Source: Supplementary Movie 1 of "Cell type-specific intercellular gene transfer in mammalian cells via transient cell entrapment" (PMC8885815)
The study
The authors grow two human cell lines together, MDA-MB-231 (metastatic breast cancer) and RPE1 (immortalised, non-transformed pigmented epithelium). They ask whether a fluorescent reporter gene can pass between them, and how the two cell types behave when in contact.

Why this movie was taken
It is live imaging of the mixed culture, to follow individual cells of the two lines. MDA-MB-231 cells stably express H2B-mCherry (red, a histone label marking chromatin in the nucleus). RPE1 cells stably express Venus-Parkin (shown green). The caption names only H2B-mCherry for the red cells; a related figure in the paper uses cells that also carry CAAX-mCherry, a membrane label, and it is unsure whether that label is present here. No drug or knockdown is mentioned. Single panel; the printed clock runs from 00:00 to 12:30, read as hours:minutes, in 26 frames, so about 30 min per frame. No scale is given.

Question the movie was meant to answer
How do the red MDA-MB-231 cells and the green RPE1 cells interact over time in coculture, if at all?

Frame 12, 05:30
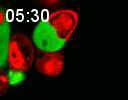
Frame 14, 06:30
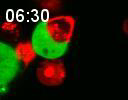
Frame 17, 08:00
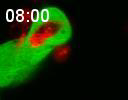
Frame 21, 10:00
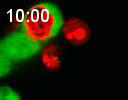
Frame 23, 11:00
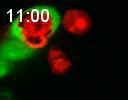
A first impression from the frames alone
A cancer cell apparently enters a non-transformed epithelial host and comes out again whole. In one plane, Venus cover around the cancer cell goes from a notch (05:30) to about half (07:00), to every visible part (08:00), then back to about half (11:30) and a quarter (12:00). The cell keeps a continuous mCherry rim and shows no nuclear fragmentation while inside. Entosis and release are known elsewhere, mostly between like cells. A full round trip through an unlike, non-transformed host in a few hours is less ordinary and could give close membrane contact without fusion. Who drives it and whether enclosure was complete in depth are not shown.

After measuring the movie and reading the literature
Cancer cell wrapped by epithelial cell, then freed
A breast cancer cell becomes wrapped by a non-cancerous epithelial cell over about three hours and lies largely free again about three hours later, which is the temporary "entrapment" that the source paper itself reports.

First, what cannot be tested: complete sealing in depth, the identity of the red cell between half-hour frames, and its survival after 11:30. What can be seen is one pair in Movie 1, in one plane.

There the visible rim of the cancer cell bordered by Venus rises from 0.28 at 05:30 to 0.57 at 07:00 and 0.98 at 08:30, stays at 0.91-0.93 until 10:30, and falls to 0.70 at 11:00 and 0.54 at 11:30; unenclosed red neighbours give 0.12-0.19. During the plateau one rimmed red cell fills a cavity free of Venus.

Several measurements go against a full round trip. The clock hides 19-29% of rays in the plateau. A dark spot suggests the host turned by more than 100 degrees between 07:00 and 08:30, which could have carried the last opening under the digits. A second RPE1 cell presses on the lower-left wall from 07:00-07:30. By 12:00 the host is out of focus, so the late low values are unsafe; the opening at 11:00 is better evidence of release. The cell looks whole at 11:30, but red fragments and vesicles appear later.

In Movie 2, of three cells followed into the green outline, one makes a clear out-in-out trip at the rim, one visits the edge, one stays, and overlap in depth is harder to exclude there. With HeLa, 0 of 303 nucleus-frames reach half cover, but few HeLa nuclei come near RPE1, so this is weak.

The best reading is transient wrapping by RPE1. The driver is untested in this movie; the paper's knockdowns point to the host, since depleting ROCK in RPE1 reduces entrapment while depleting it in the donor leaves gene transfer unchanged.

None of this is new. The source paper is titled for transient entrapment, cites this movie, says donor cells keep their boundaries, calls the state reversible within hours, plots its frequency over 40 h, and shows z-slices and cell-in and cell-out rows. Exit from a host is also known for like cells: 4 of 13 in MCF7. What is left is per-frame cover, and a warning that this movie alone does not prove complete enclosure. Exit by a different side from entry is n = 1 and untestable here. I score it low.

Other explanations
The first two and the last can be true together with a transient wrap.
Deep cup never fully sealed (about 40%): for, cover is 0.91-0.98, up to 29% of rays are hidden, and host rotation could carry the opening under the clock. Against: thin green around the digits at 09:30. Only a stack or a quencher decides.
Pocket between two RPE1 cells (about 15%): for, the second cell arrives as the lower-left closes, and Fig. S4c labels cells C1 and C2 around an entrapped cell. Against: at 09:30-10:00 the first cell's own thin ring runs round most of the rim.
Overlap in depth, one cell above the other (about 10%): against, the cavity lacks Venus (13-17 of 255, a check, masks include stray pixels) and its rim is sharp. In Movie 2 at 02:00-03:30 the enclosed cell does look dim under green, so overlap is a stronger rival there.
Release is only a focus change (about 10%): for, green edge gradient halves by 12:00. Against: the rim is already open at 11:00 while the edge is sharp.
A different red cell at 11:30 (about 10%): for, two free red cells are near from 10:00 and frames are 30 min apart. Against: both are still visible elsewhere at 11:30.

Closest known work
Nearest: PMC8885815 (source, opened): same cells and movie; reports entry, intact boundaries and exit. Left as new: only the per-frame cover and the cautions about this movie.
PMC5624876 (opened at passages): entosis in adherent MCF7; in 4 of 13 traced cells the inner cell exited. Same: adherent host, live exit. Differs: like cells, adhesive junctions, mostly degradation.
PMC9102690 (review, opened at passages): entotic inner cells can be viable for many hours and escape; cites 12-18% release in MCF7 and MCF10A. Differs: homotypic.
PMC4221723 (opened at passages): MDA-MB-231 with MDCK in 3D; the reverse direction, cancer cells surround and destroy epithelium.
PMC3610684 (abstract only): tumour/immune cell-in-cell.

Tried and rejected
The first segmentation merged the cell with the clock and neighbours, so its cover values (0.62-0.69 at 08:30-10:30) were replaced by the ray measurement with clock masking. Open arcs at 40-60 degrees at 09:00-09:30 were rejected: the ray stops at an unlabelled dark part of the red cell with green outside it. Dark-spot fixes at 08:00 and 09:00 judged unreliable. The Movie 2 count in a check is not a rate of entrapment. Searches 19-22, 29, 30 and 32 found no other paper on this cell pair.

